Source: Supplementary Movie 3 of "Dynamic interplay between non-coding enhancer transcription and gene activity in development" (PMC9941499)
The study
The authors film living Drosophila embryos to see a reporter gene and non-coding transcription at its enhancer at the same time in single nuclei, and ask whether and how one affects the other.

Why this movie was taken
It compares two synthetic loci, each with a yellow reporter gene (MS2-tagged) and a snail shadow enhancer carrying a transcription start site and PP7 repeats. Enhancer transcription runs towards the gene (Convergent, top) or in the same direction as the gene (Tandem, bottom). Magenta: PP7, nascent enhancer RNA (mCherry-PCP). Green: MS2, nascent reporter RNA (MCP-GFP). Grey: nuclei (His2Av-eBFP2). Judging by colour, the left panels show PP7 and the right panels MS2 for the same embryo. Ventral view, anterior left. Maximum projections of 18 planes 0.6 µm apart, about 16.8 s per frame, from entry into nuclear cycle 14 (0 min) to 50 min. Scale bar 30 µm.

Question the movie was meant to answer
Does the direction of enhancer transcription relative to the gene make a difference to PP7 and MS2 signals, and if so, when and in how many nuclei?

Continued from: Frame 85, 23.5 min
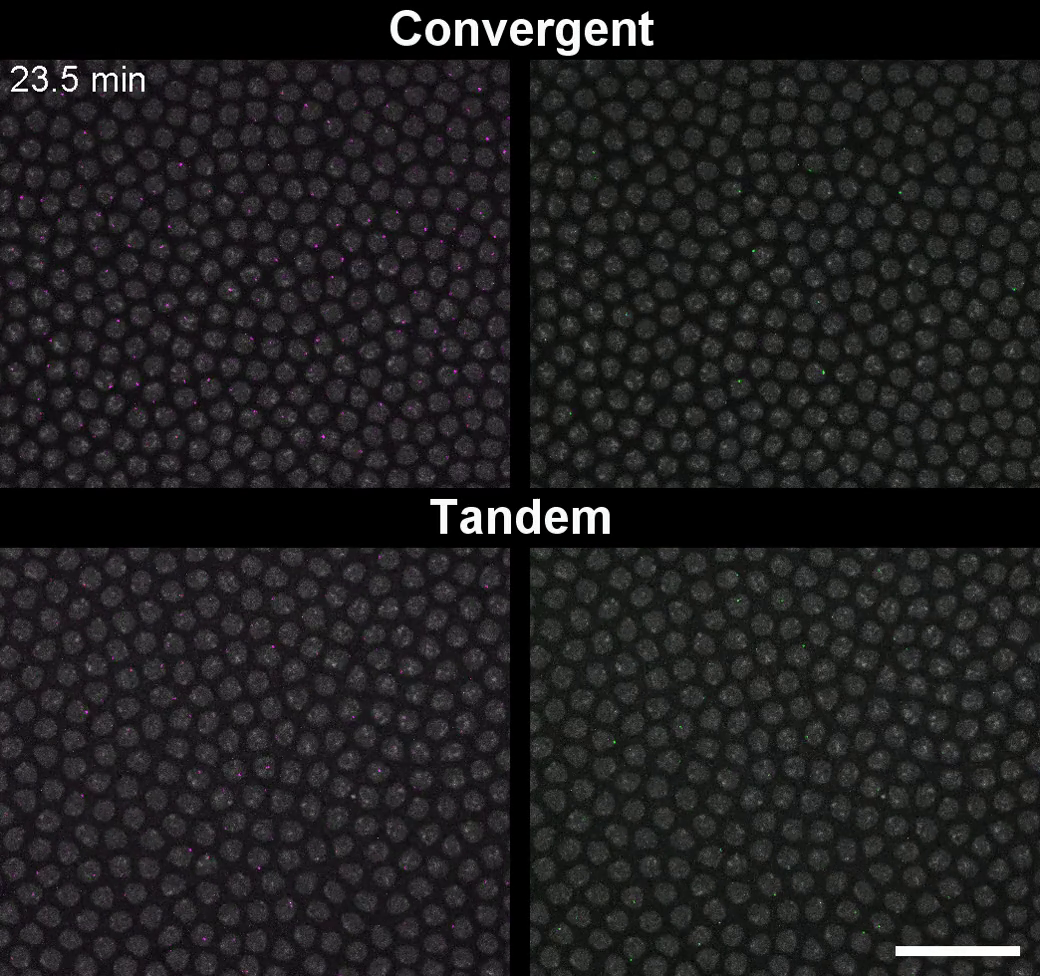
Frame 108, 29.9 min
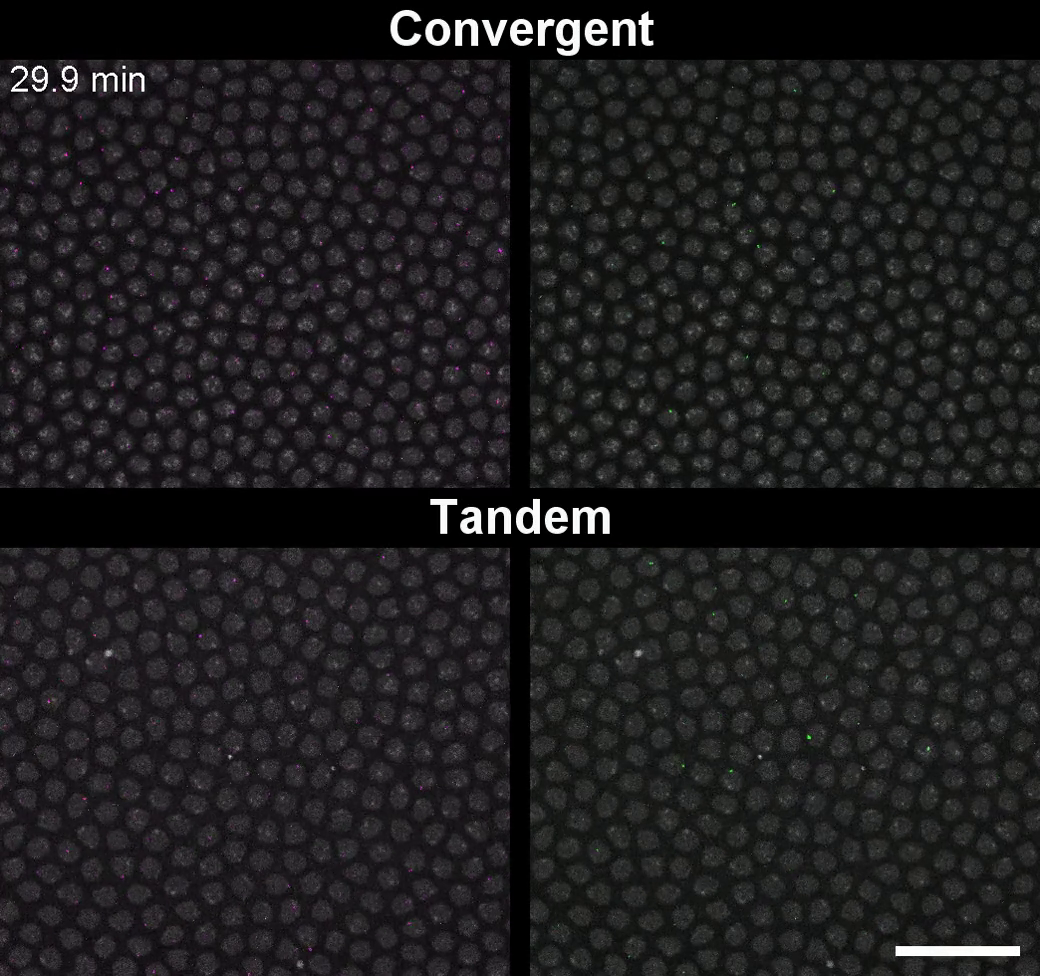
Enhancer transcription is now waning in Convergent too, several minutes after Tandem. PP7 stays in over 100 Convergent nuclei until about 27 min, then falls to about 75 dimmer spots, so initiation at the enhancer start site is probably no longer replacing departing polymerases. Tandem retains about 25. Diffuse mCherry-PCP holds steady, which argues against bleaching; nuclei settling deeper as cellularisation proceeds could still add to the loss.

Reporter loci keep bursting in both embryos. Until about 28 min MS2 marks ten to thirteen Convergent nuclei and up to twenty Tandem ones, and both fall to about nine now. In Convergent, a central nucleus shows strong MS2 at 27 min with PP7 at the matching position, then goes dark by about 28.7 min, and most nuclei lit now are new. In Tandem, a central nucleus bright at 28.8 min has dimmed, while another brightens strongly within about a minute, suggesting rapid polymerase loading.

That new burst and most other current MS2 spots lack visible PP7, so strong reporter firing does not require detectable enhancer transcription at that moment. The equal counts leave direction with little visible effect now. Neither gene has rebounded as PP7 falls, and both remain far below the study's companion embryo without an enhancer start site, where MS2 marks nearly half the nuclei at this age.

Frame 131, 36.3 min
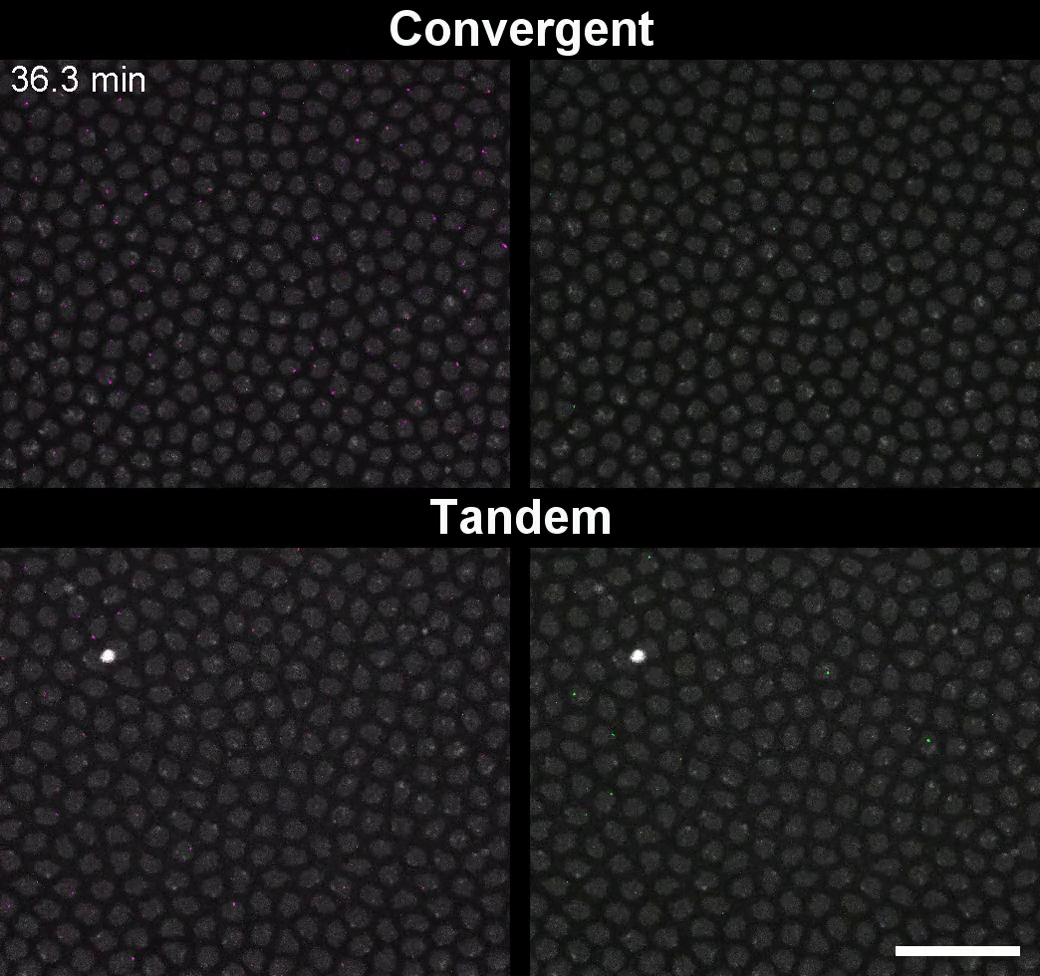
Reporter transcription is now almost extinguished in Convergent, yet its enhancer start site keeps firing. MS2 falls from about nine nuclei to about three weak spots, while PP7 declines only slowly, to about sixty nuclei, several of them bright. Enough activator must still reach the locus to fire that start site, so the silent gene fits enhancer polymerases disturbing reporter transcription, by collision or by displacing activators on their way across the enhancer.

Tandem shows roughly the reverse, with PP7 in fewer than twenty nuclei and half a dozen MS2-positive nuclei, four of them distinct. Its strong central burst holds through 33.0 min and then vanishes within one frame, while other nuclei light up, so the gene can still start new bursts. Polymerases reading through from the gene might suppress Tandem's enhancer start site, but this is a guess. A His2Av-bright body also swells among the anterior Tandem nuclei from about 32 min, perhaps condensed chromatin or yolk.

Reporter output has fallen in both embryos, but a general age-related shutdown is unlikely: in the study's companion embryos that lack the start site, or transcribe away from the enhancer, over 100 nuclei still carry MS2 at this age (Supplementary Movies 1 and 4).

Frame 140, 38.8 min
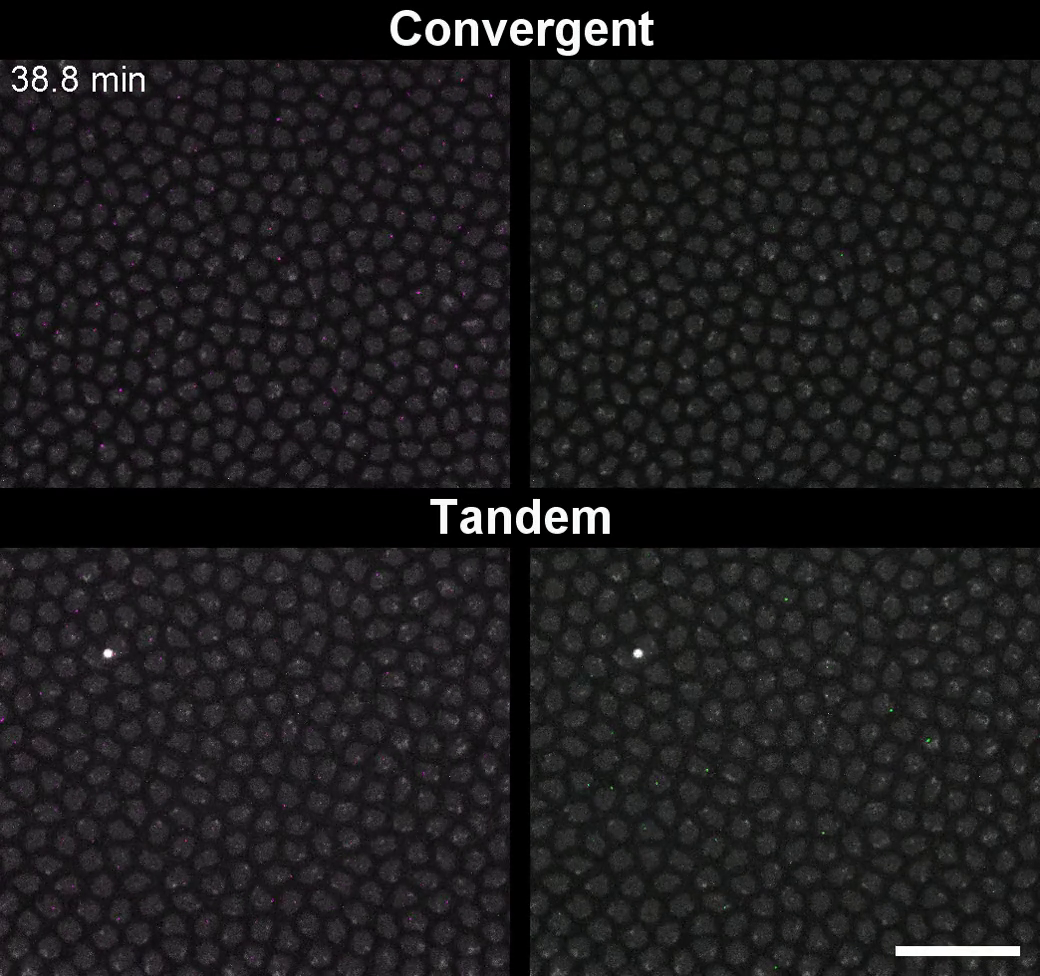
Reporter transcription has now all but stopped in Convergent, while Tandem loci are still starting new bursts. The weak Convergent MS2 spots from 36.3 min have gone, leaving at most one faint candidate. PP7 persists in forty to fifty Convergent nuclei, down from about sixty to seventy, and the brightest spots have dimmed. One anterior nucleus switches on at about 37 min and keeps its PP7 beyond 38.8 min, suggesting that the enhancer start site can still begin new rounds of transcription.

In Tandem, MS2 doubles from about six to a dozen nuclei, several of them weak. One posterior nucleus stays lit throughout, consistent with continued polymerase loading. A neighbour of it switches on at about 37.1 min and brightens for a minute, while a more central locus dims and is lost after 38.3 min. None of the clearest MS2 spots has an obvious PP7 partner.

Tandem's reporter is therefore not simply shutting down with age. Head-on interference remains plausible in Convergent, but most silent genes there lack detectable PP7 too, so transcription at that moment cannot be what silences each one. Earlier disturbance of the enhancer, or weakened promoter activation, could also contribute.

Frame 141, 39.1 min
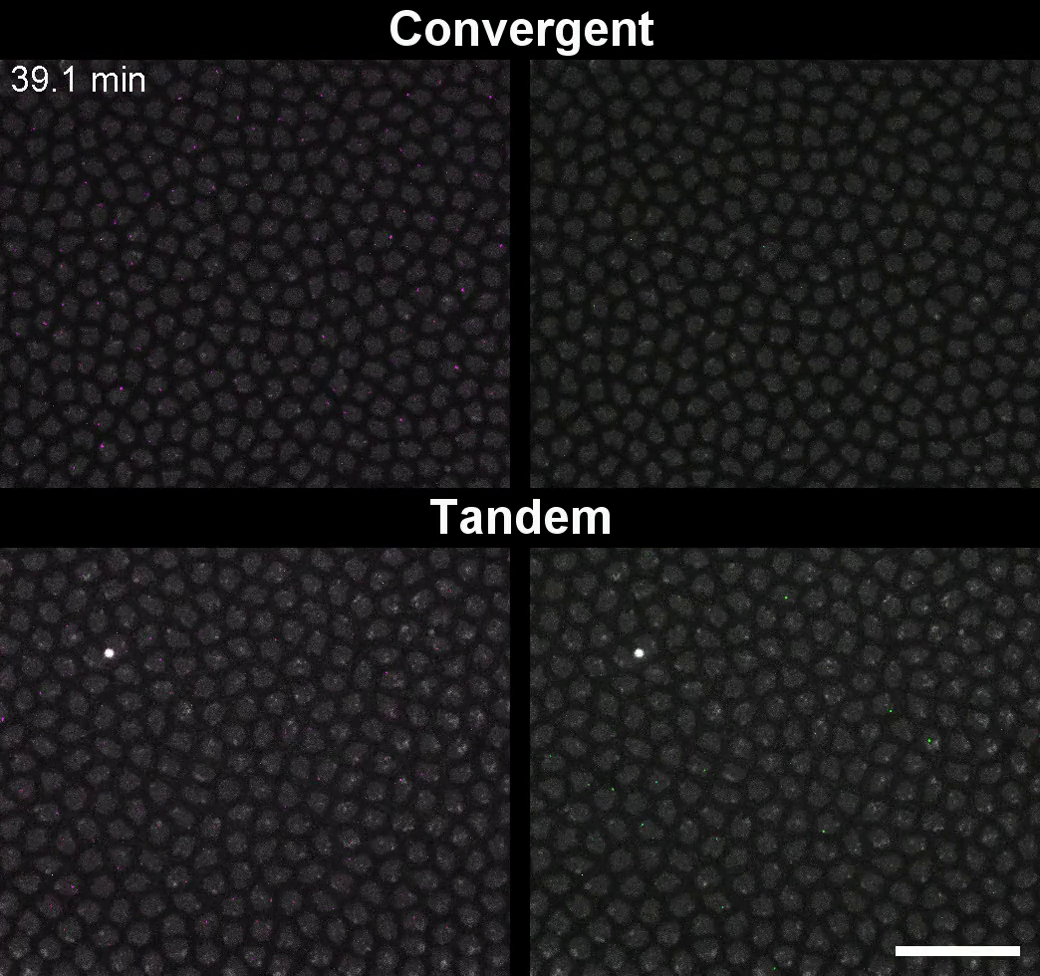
Neither locus changes its overall state over this single 17-second step. Convergent's reporter stays essentially silent, with at most a faint MS2 candidate, while its enhancer start site remains active in about fifty nuclei. Several of the clearest PP7 spots, including those in two anterior nuclei and one posterior nucleus, hold their place, as expected if tagged transcripts are still attached to polymerase. Elsewhere, a central nucleus loses its PP7, and of two neighbouring posterior nuclei one dims as the other brightens. Such quick changes suit loci carrying few nascent enhancer RNAs, but one frame cannot separate release or reloading from detection noise or a shift in depth.

In Tandem, a dozen or so nuclei keep MS2, including the persistent posterior nucleus and its recently activated neighbour, so these bursts continue. An anterior reporter locus brightens slightly while a more central weak one disappears. PP7 remains sparse, without an obvious partner at the clearest MS2 spots. The contrast between geometries therefore holds, but this step adds no new evidence for head-on interference over weakened promoter activation.

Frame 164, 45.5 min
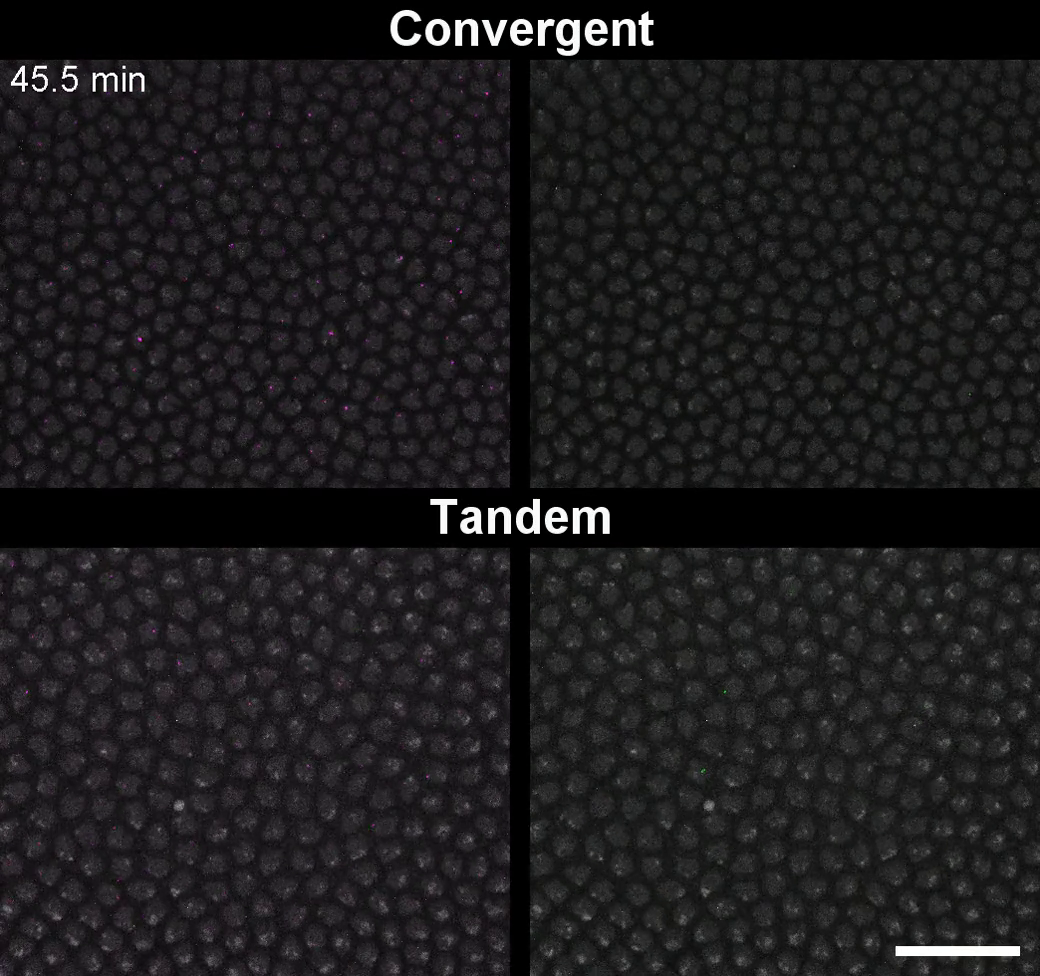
Reporter transcription now fades in Tandem as well, while Convergent's enhancer start site keeps beginning new rounds. Tandem drops from about a dozen MS2-positive nuclei to two clear ones. The persistent posterior nucleus and its neighbour are dark, and the two lit now are more anterior, so a few promoters still start bursts as older ones release their transcripts. The decline is not general at this age, because companion embryos without an enhancer start site, or with transcription leaving the enhancer, still show MS2 in over 100 nuclei (Supplementary Movies 1 and 4). It may instead reflect this locus or this particular embryo.

In Convergent, PP7 holds at forty to fifty nuclei, including loci that were dark at 39.1 min and have since turned bright, which points to fresh polymerase loading. MS2 is nearly absent, but not wholly: one anterior nucleus fires a burst from about 41 to 44 min with no PP7 at its site. PP7 stays sparse in Tandem.

Enhancer transcription therefore still differs between the geometries, but with both reporters nearly silent, this interval says little about head-on interference. Tandem's gene has faded although its enhancer transcription was already low, so ongoing enhancer transcription does not readily explain that loss.

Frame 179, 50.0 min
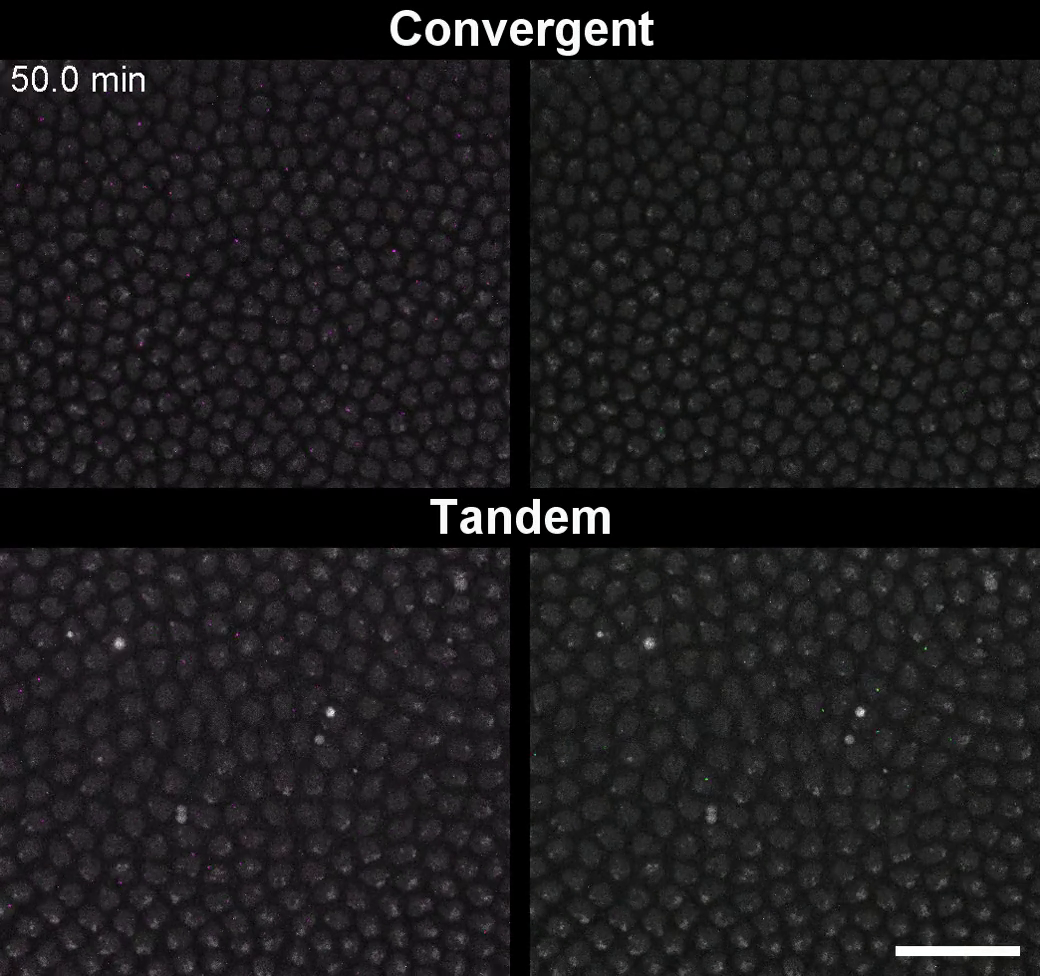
Enhancer transcription is now weakening in Convergent, while a few reporter loci still start bursts in both embryos. Convergent PP7 falls from just over forty nuclei to about twenty-five, mostly dim. One anterior locus that was bright at 45.5 min stays strong to about 46.7 min, then fades to a trace, as if departing polymerases are no longer fully replaced. Two Convergent genes fire meanwhile, one posterior from about 46 to 49 min and one anterior from about 46.6 min to nearly the end, without PP7 at their positions. Their promoters are therefore still competent, but two bursts are too few to show that falling enhancer transcription releases the gene.

In Tandem, about six nuclei carry MS2, mostly at different loci from the two clear ones before, without an obvious PP7 partner at the clearest spots. PP7 there stays sparse.

Small, bright, compact bodies also appear among Tandem's nuclei, too small and too few to indicate division. They could be extruded chromatin or autofluorescent yolk. Over the movie, Tandem favours the reporter and Convergent sustains enhancer RNA, but one embryo each cannot prove cause.

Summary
Each locus uses one snail shadow enhancer to drive a yellow reporter and a start site at the enhancer itself. Nascent RNA collects coat protein, so spots report polymerases at work. Both loci are silent at 0.0 min, soon after mitosis. PP7 appears near 2 min, multiplies from 3 min, and by 8–10 min marks about 150 Tandem and 130 Convergent nuclei, roughly half and over a third. MS2 is much rarer. It peaks in nearly forty Tandem nuclei at about 11 min and then declines unevenly; in Convergent it never exceeds about fourteen. Tandem loses most PP7 between 10 and 22 min, reaching about 45 nuclei, then about 20 by 36 min. Convergent holds about 100 until 27 min, then falls slowly to about 60 at 36 min and 25 at 50 min. Individual genes switch on and off over minutes, consistent with bursting. MS2 counts match at about nine at 29.9 min. Convergent reporters are almost silent from 36 min, with isolated bursts at 41–44 and 46–50 min, while Tandem lights a dozen nuclei at 38.8 min and about six at 50.0 min.

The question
Yes for these two embryos, but direction is the smaller part of the story. Tandem has more MS2-positive nuclei at 11–16 min (24–38 against 4–10) and at 38.8 min (12 against none clear); the difference is slight at 23.2 and 29.9 min. PP7 is comparable early, then more persistent in Convergent (about 110 against 40 at 23.2 min, 43 against 17 at 38.8 min). Diffuse mCherry-PCP falls alike in both, so bleaching does not explain this.

Companion movies of the study supply the missing baseline. Without an enhancer start site, MS2 marks about 80 nuclei at 15.6 min and 140 of 300 at 30 min (Supplementary Movie 1), so both geometries are strongly impaired and Tandem is not helping the gene. When PP7 transcription instead runs outward, away from the enhancer, about 150 nuclei show PP7 and about 140 show MS2 at 15.6 min (Supplementary Movie 4). Promoter competition and a general late shutdown are therefore poor explanations. The pattern fits polymerases crossing the enhancer and disturbing it, as in other Drosophila transgenes [PMC3852481], with head-on collision perhaps adding to the loss in Convergent. The movie shows no activator binding, and one embryo per geometry cannot prove cause.

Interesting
1. During 11.5–16.6 min, 62% of Tandem MS2 spots coincide with PP7, although about 35% of nuclei carry PP7; in Convergent 31% coincide, just the share of PP7-positive nuclei. Before 8 min the figure is over 60% in both. Loci can apparently make both RNAs in either geometry, and Convergent loses that association later. Moderate confidence, because sister chromatids are unresolved. Single-locus traces across many embryos, and a terminator between the units, would test it.

2. Tandem enhancer RNA falls early, yet its gene does not rebound and later fades too, unlike companion embryos. Read-through from the gene might suppress the enhancer start site, or an earlier disturbance of the enhancer may outlast enhancer transcription; an embryo-specific fault is also possible. Low confidence. A strong terminator after yellow should prolong PP7 if read-through is the cause, and blocking enhancer transcription early but not late would test for a lasting effect.

3. A bright compact His2Av-channel body appears among anterior Tandem nuclei at about 27 min and is strongest from 32 to 41 min; several more appear by 50.0 min. They could be condensed chromatin from damaged nuclei or autofluorescent yolk. Low confidence. Imaging unlabelled embryos, a DNA dye and a nuclear-envelope marker would distinguish these.

